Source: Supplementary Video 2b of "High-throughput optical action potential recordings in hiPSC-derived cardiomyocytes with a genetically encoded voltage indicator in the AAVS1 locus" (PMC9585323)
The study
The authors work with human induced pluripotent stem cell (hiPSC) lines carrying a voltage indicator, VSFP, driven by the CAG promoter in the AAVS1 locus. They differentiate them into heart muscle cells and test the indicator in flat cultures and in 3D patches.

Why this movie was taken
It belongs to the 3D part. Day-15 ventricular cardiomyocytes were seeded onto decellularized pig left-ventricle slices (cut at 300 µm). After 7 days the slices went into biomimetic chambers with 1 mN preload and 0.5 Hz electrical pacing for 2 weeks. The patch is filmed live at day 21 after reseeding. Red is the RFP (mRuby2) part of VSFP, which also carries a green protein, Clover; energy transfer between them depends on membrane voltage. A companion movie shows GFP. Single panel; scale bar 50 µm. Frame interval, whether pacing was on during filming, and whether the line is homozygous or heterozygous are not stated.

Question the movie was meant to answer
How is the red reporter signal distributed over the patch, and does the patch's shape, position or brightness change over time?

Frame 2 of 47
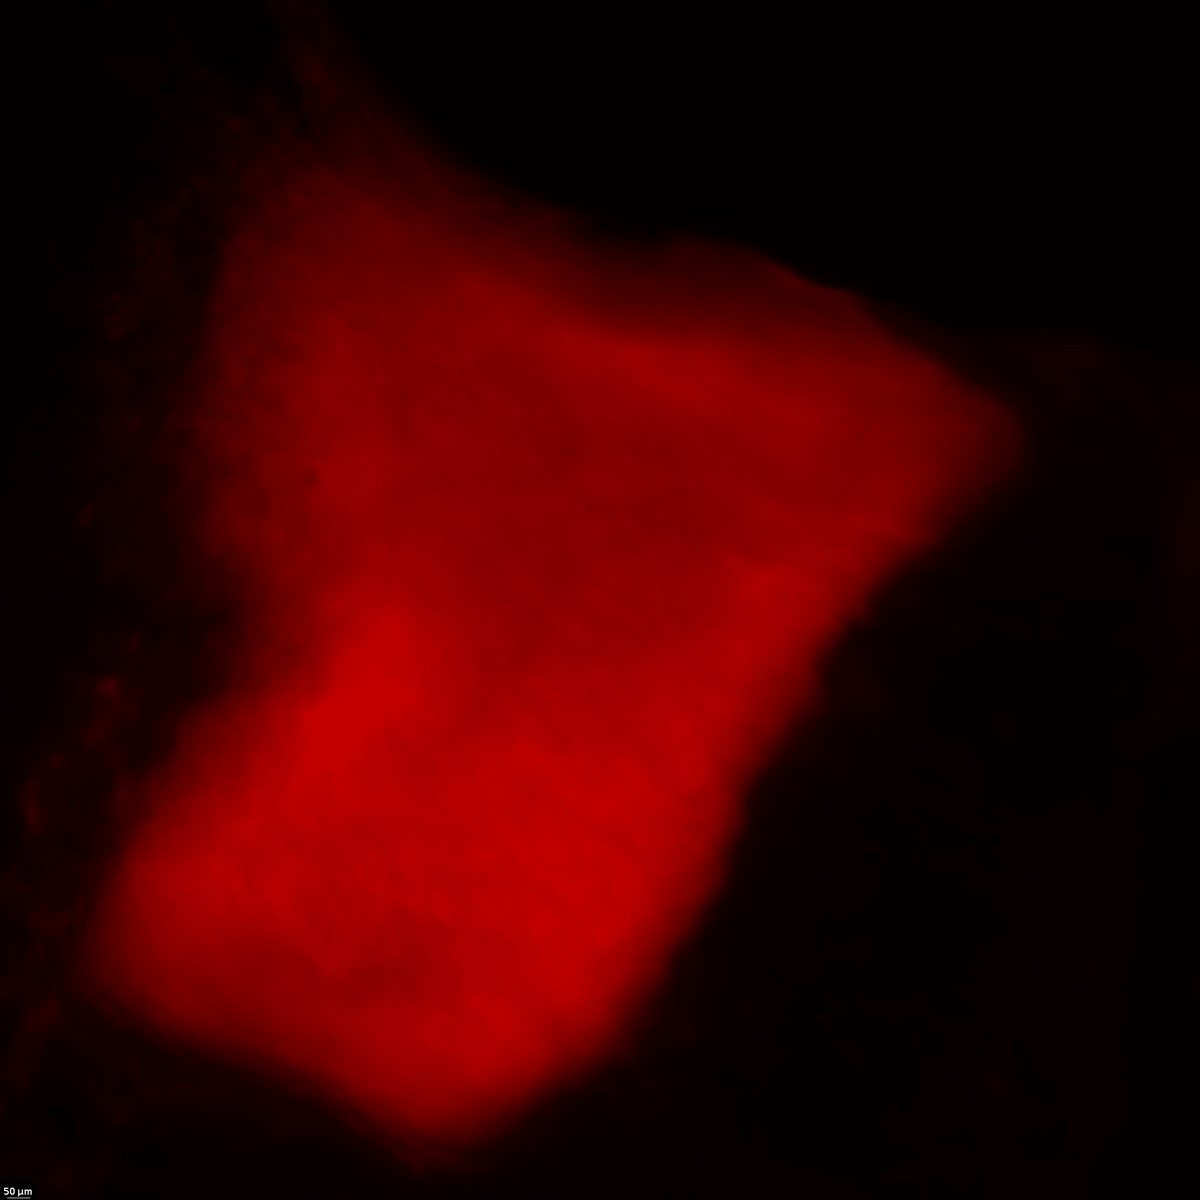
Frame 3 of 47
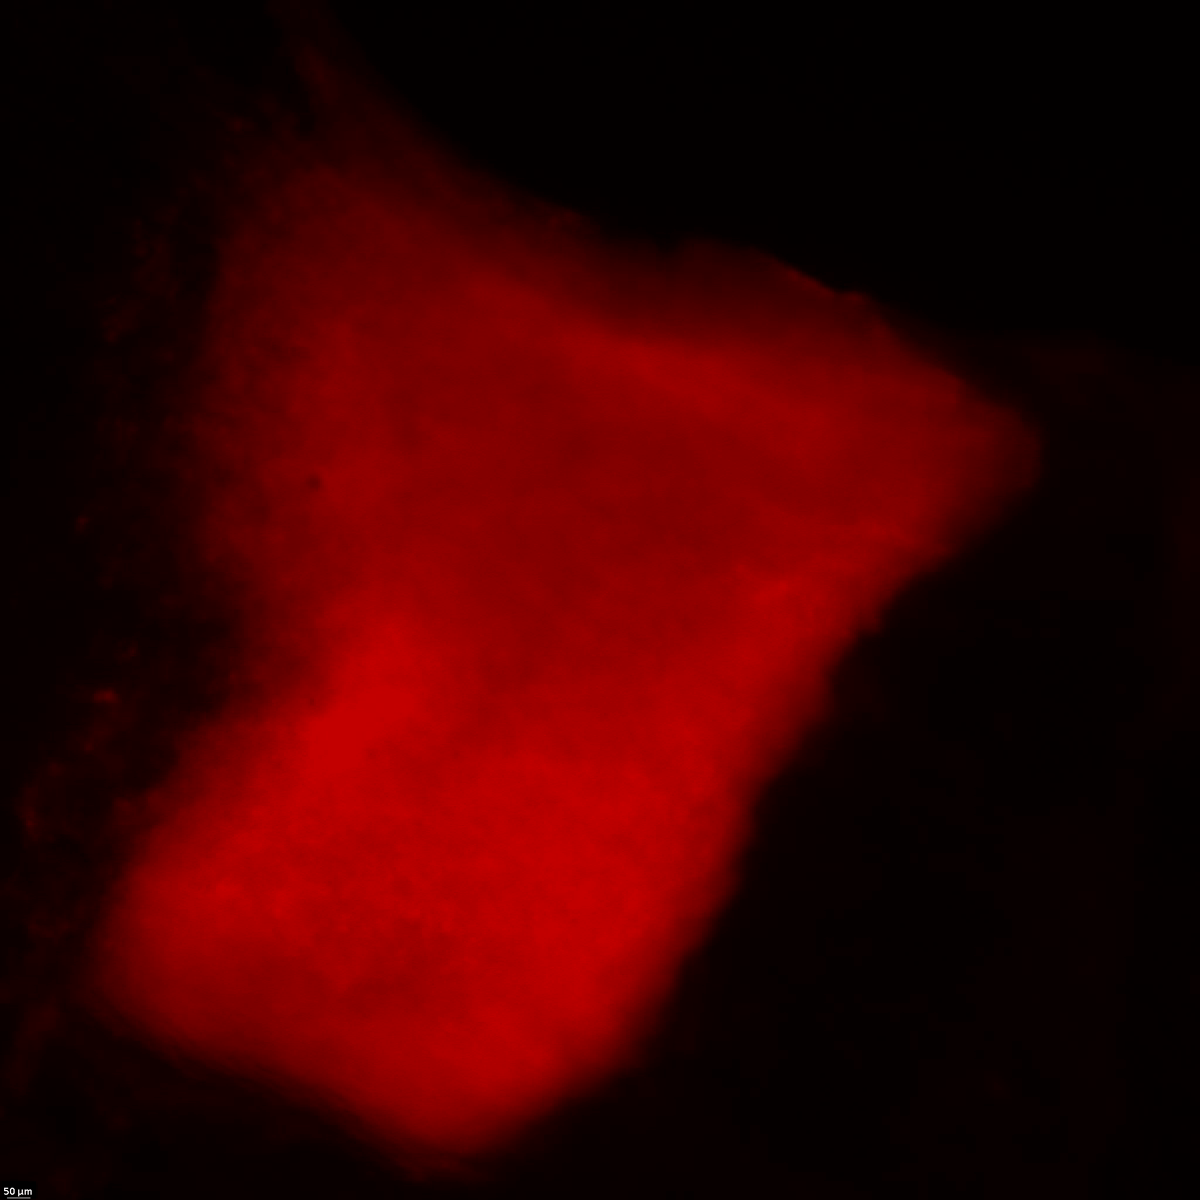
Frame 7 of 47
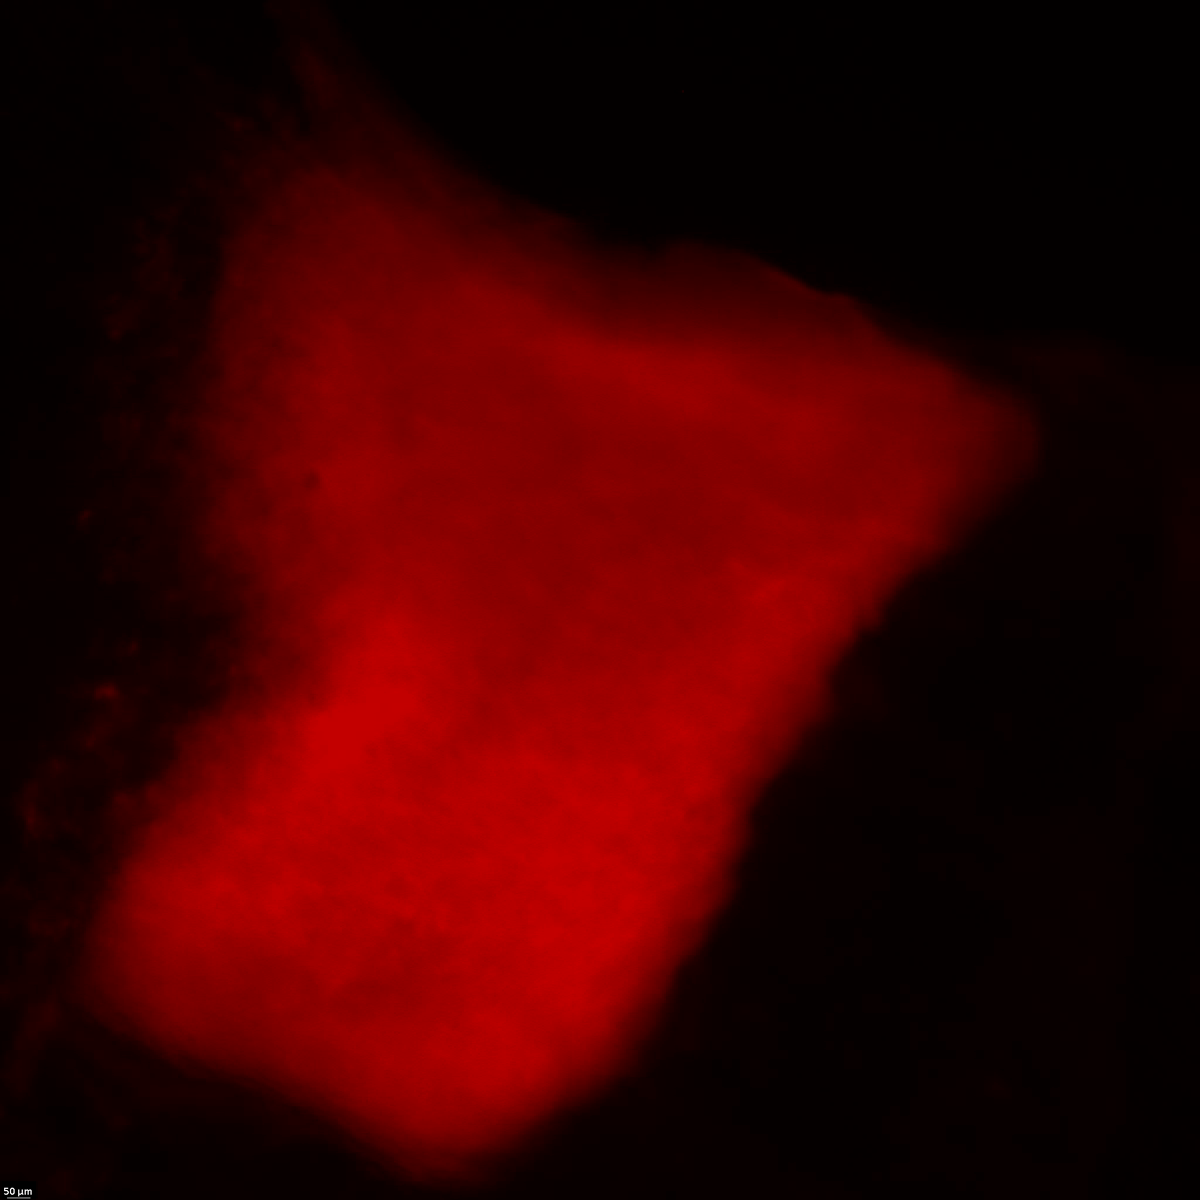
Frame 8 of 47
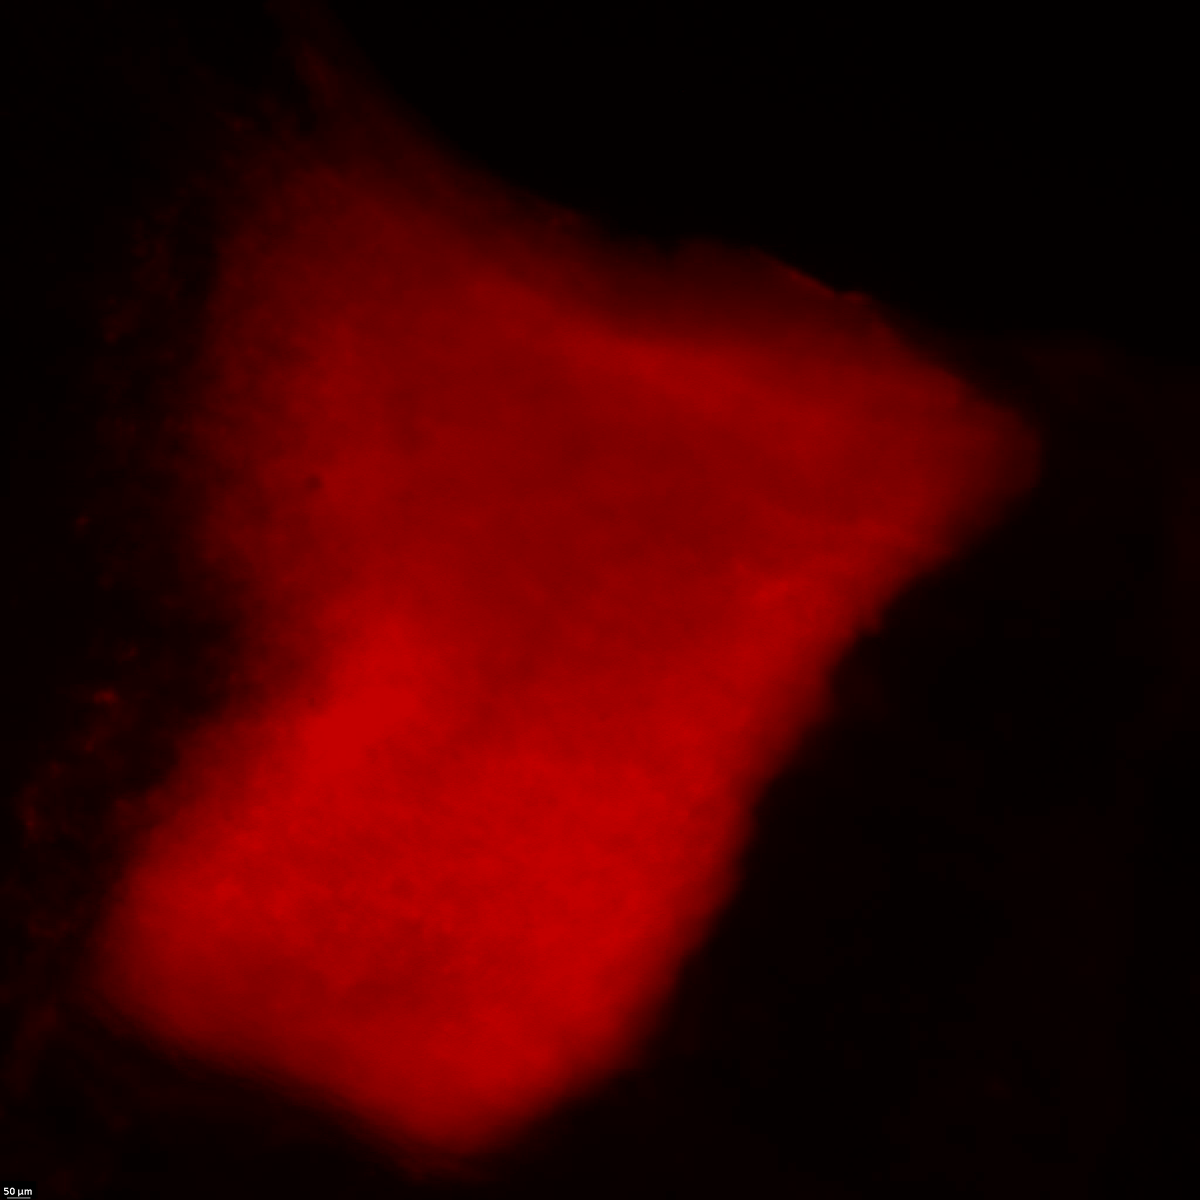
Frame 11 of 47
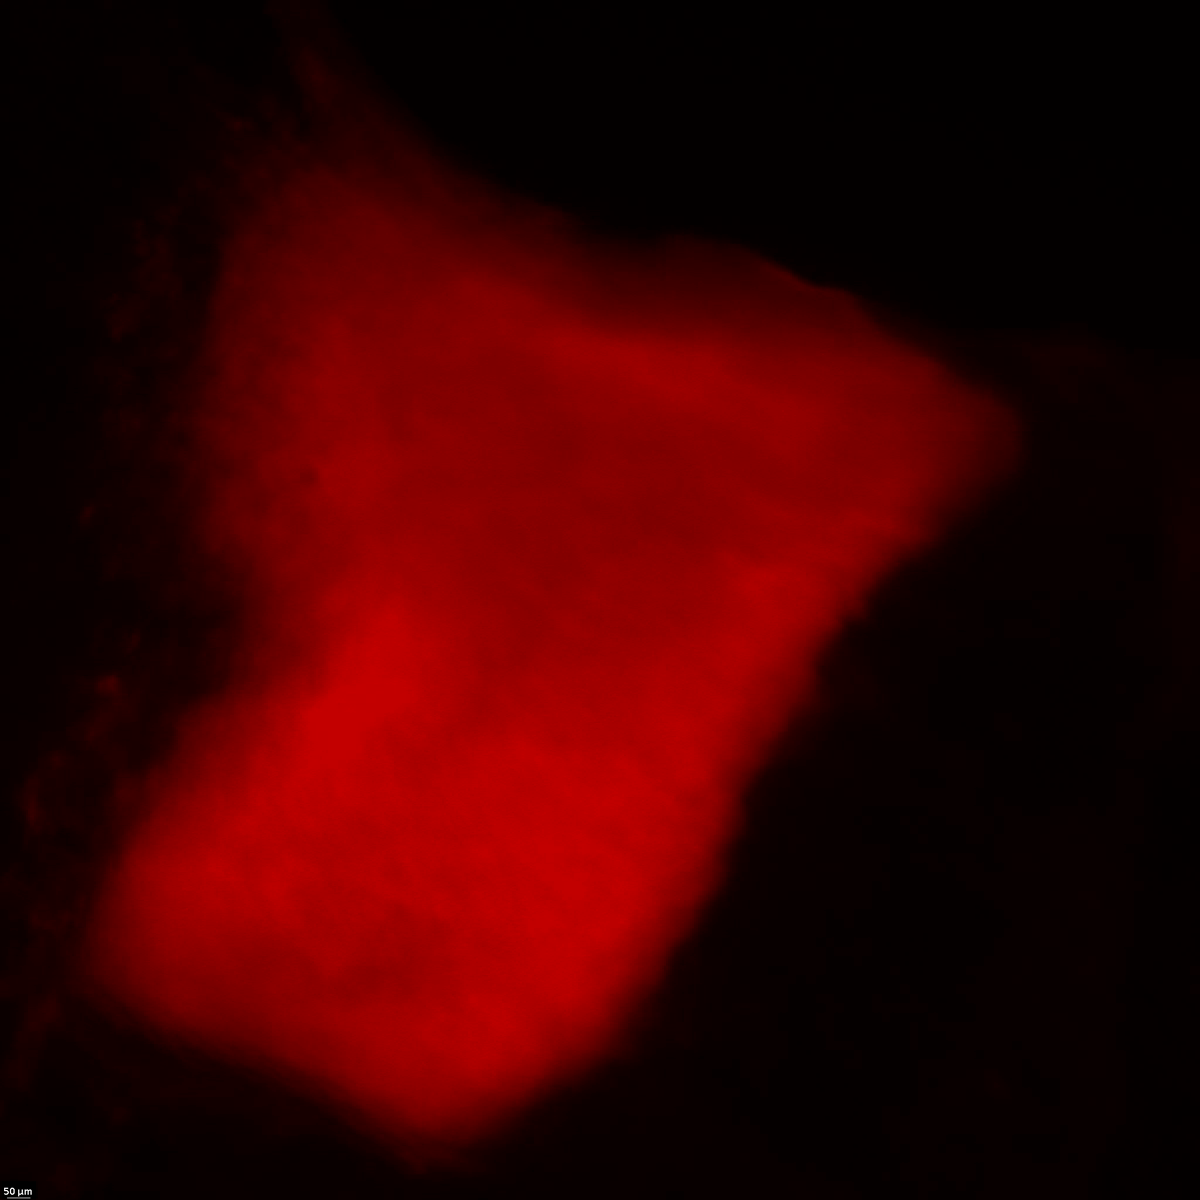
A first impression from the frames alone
One fixed beat period puts the mixed contraction postures in order, with the lower half leading and the upper half releasing last. Seen: shortening appears at frames 2, 7, 11, 16, 20, 25, 30, 34, 39 and 44. The lower half and long flank are shortened first at 20 and 34, the whole patch at 2, 11, 25, 39 and 44, and only the upper half at 7, 16 and 30. Inference: if a period of about 4.7 frames is subtracted beat by beat, the captured phases run 34, 20, 39, 25, 11, 44, 30, 16, 2, 7. That is lower-first, then whole patch, then upper-only, with frame 2 the only misfit. One repeating beat sampled at drifting phases therefore explains postures that look like different beats. It also supports a lower-to-upper sequence without using the companion movie. Possible causes are slow conduction, later or slower relaxation in the upper muscle, or uneven anchoring. Because the frame interval is unknown, strobing of a faster beat could reverse the order.

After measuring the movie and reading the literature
Early-pulling half of heart patch gets stretched
In one lab-grown human heart-muscle patch, snapshots from ten slightly slowing beats fit together as one repeating beat in which the lower half moves first, the upper half stays shortened longest, and the lower half is drawn out lengthwise past its resting length while the upper half finishes.

First, what could not be tested: there are no timestamps, no fast imaging, no second patch and no direct measure of conduction. Everything below is one patch.

All ten listed contractions are real, and no other red frame shows one. Two of ten move only the lower half, five the whole patch and three mainly the upper half. Strain adds something displacement hides. In six of ten red frames the lower half is longer vertically than at rest, by about 1 to 4%, while the upper half is shortened; the same is true in six of ten green frames. So 'upper only' means the lower half is being drawn out, not merely relaxed. This holds lengthwise only; crosswise it stays short or neutral. A synthetic 2% shortening was recovered as 2.09% and a quiet frame read near zero. A second tracker agrees on the six red frames, but disagrees in size or sign on some rising frames, and is too noisy for vertical strain at frames 20 and 34.

A strictly fixed period orders the postures only moderately (tau 0.64-0.69). Letting the interval lengthen from about 4.5 to 4.8 frames gives 1.00 for my own ordering, and 0.82-0.87 for two automatic orderings (p below 0.01). Frame 2 then belongs early, beside 11. Jitter rather than steady slowing is not excluded.

The green companion, same patch, is a partial test. With red-only beat times and one offset, all twenty events form nearly one rise and fall, which none of 500 shuffles matched. But automatic ordering of green by itself is weak (p 0.09-0.25; without refitting, 0.11-0.73), and it holds no lower-only frame.

Motion alone cannot exclude a strobed, reversed beat. Voltage argues against that: green, which falls on depolarisation (Fig 4E), is lowest in three of three frames folded to the start and near baseline in five of five folded to the end. Comparing red at matched phase keeps this pattern.

The cause is untested. The upper half starts at most slightly late, on two small movements, yet stays short well after. Later relaxation above and a softer lower end fit best; a slightly longer green deficit above is a hint only. Anchoring remains open.

The source paper does not report this in the text, Figure 4 or supplements read. Uneven contraction with suspected passive stretch is known in stem-cell heart sheets (PMC7511828), and rebound stretch in whole ventricles (PMC10716988). What is left is a modest new case in a recellularised slice. Two-channel filming at 50 frames per second, on several patches, would settle it.

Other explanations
1. Strictly fixed period, frame 2 alone misfit: less good (tau 0.64-0.69) but still above chance (p 0.013-0.028). In the hand order both 2 and 11 belong before 39, 25 and 44. About 10%.
2. Strobed faster beat, order reversed: motion alone allows it; GFP puts depolarisation at the folded start in 3 of 3 frames, against it. About 6%.
3. Irregular beats with different contraction patterns: one curve fits 20 of 20 events (0 of 500 shuffles), but green alone does not prove it. About 10%.
4. Uniform activation with a softer or differently anchored lower end: could cause the late stretch; explains the 2 lower-only frames less well. About 30% as main cause of the stretch.
5. Tracking or out-of-plane artefact: both trackers give the late lower stretch in 6 of 6 red frames, but disagree on vertical strain in the rising green frames. About 8% for the stretch.
6. Slow conduction alone: onset lag is small beside the long upper tail. About 15%; no conduction measurement exists.

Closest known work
Nearest opened: PMC7511828 (passages). hiPSC-CM monolayers, field potential plus motion vectors: excitation spreads one way, contraction starts at several sites, relaxation starts centrally, and the centre 'may be passively stretched'. Same: mismatched regional contraction and relaxation. Left as new: a 3D recellularised slice, and measured lengthening beyond rest in the earlier-moving half, in one patch.
PMC10716988 (passages): early shortening then systolic rebound stretch of the earlier activated wall, patients and model. Same signature; whole ventricles.
PMC9172765 (opened, little relevant found): method for motion-tracked optical mapping.
PMC4512705 (not opened; abstract): model of asynchronous hearts.
PMC9585323 (source, opened): not reported.

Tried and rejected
Strict fixed period. Rigid linear programme over 20 events: infeasible in both directions, so it decides nothing. Automatic order of green alone: weak or not significant, because the displacement ratio does not rise steadily in the tail. ILK flow: first look only. RFP alone as voltage marker: mostly follows local area. First block run failed on a library argument and was redone with controls. 2D movies unsuitable. Earlier wording that the trackers agree throughout was wrong and is withdrawn.

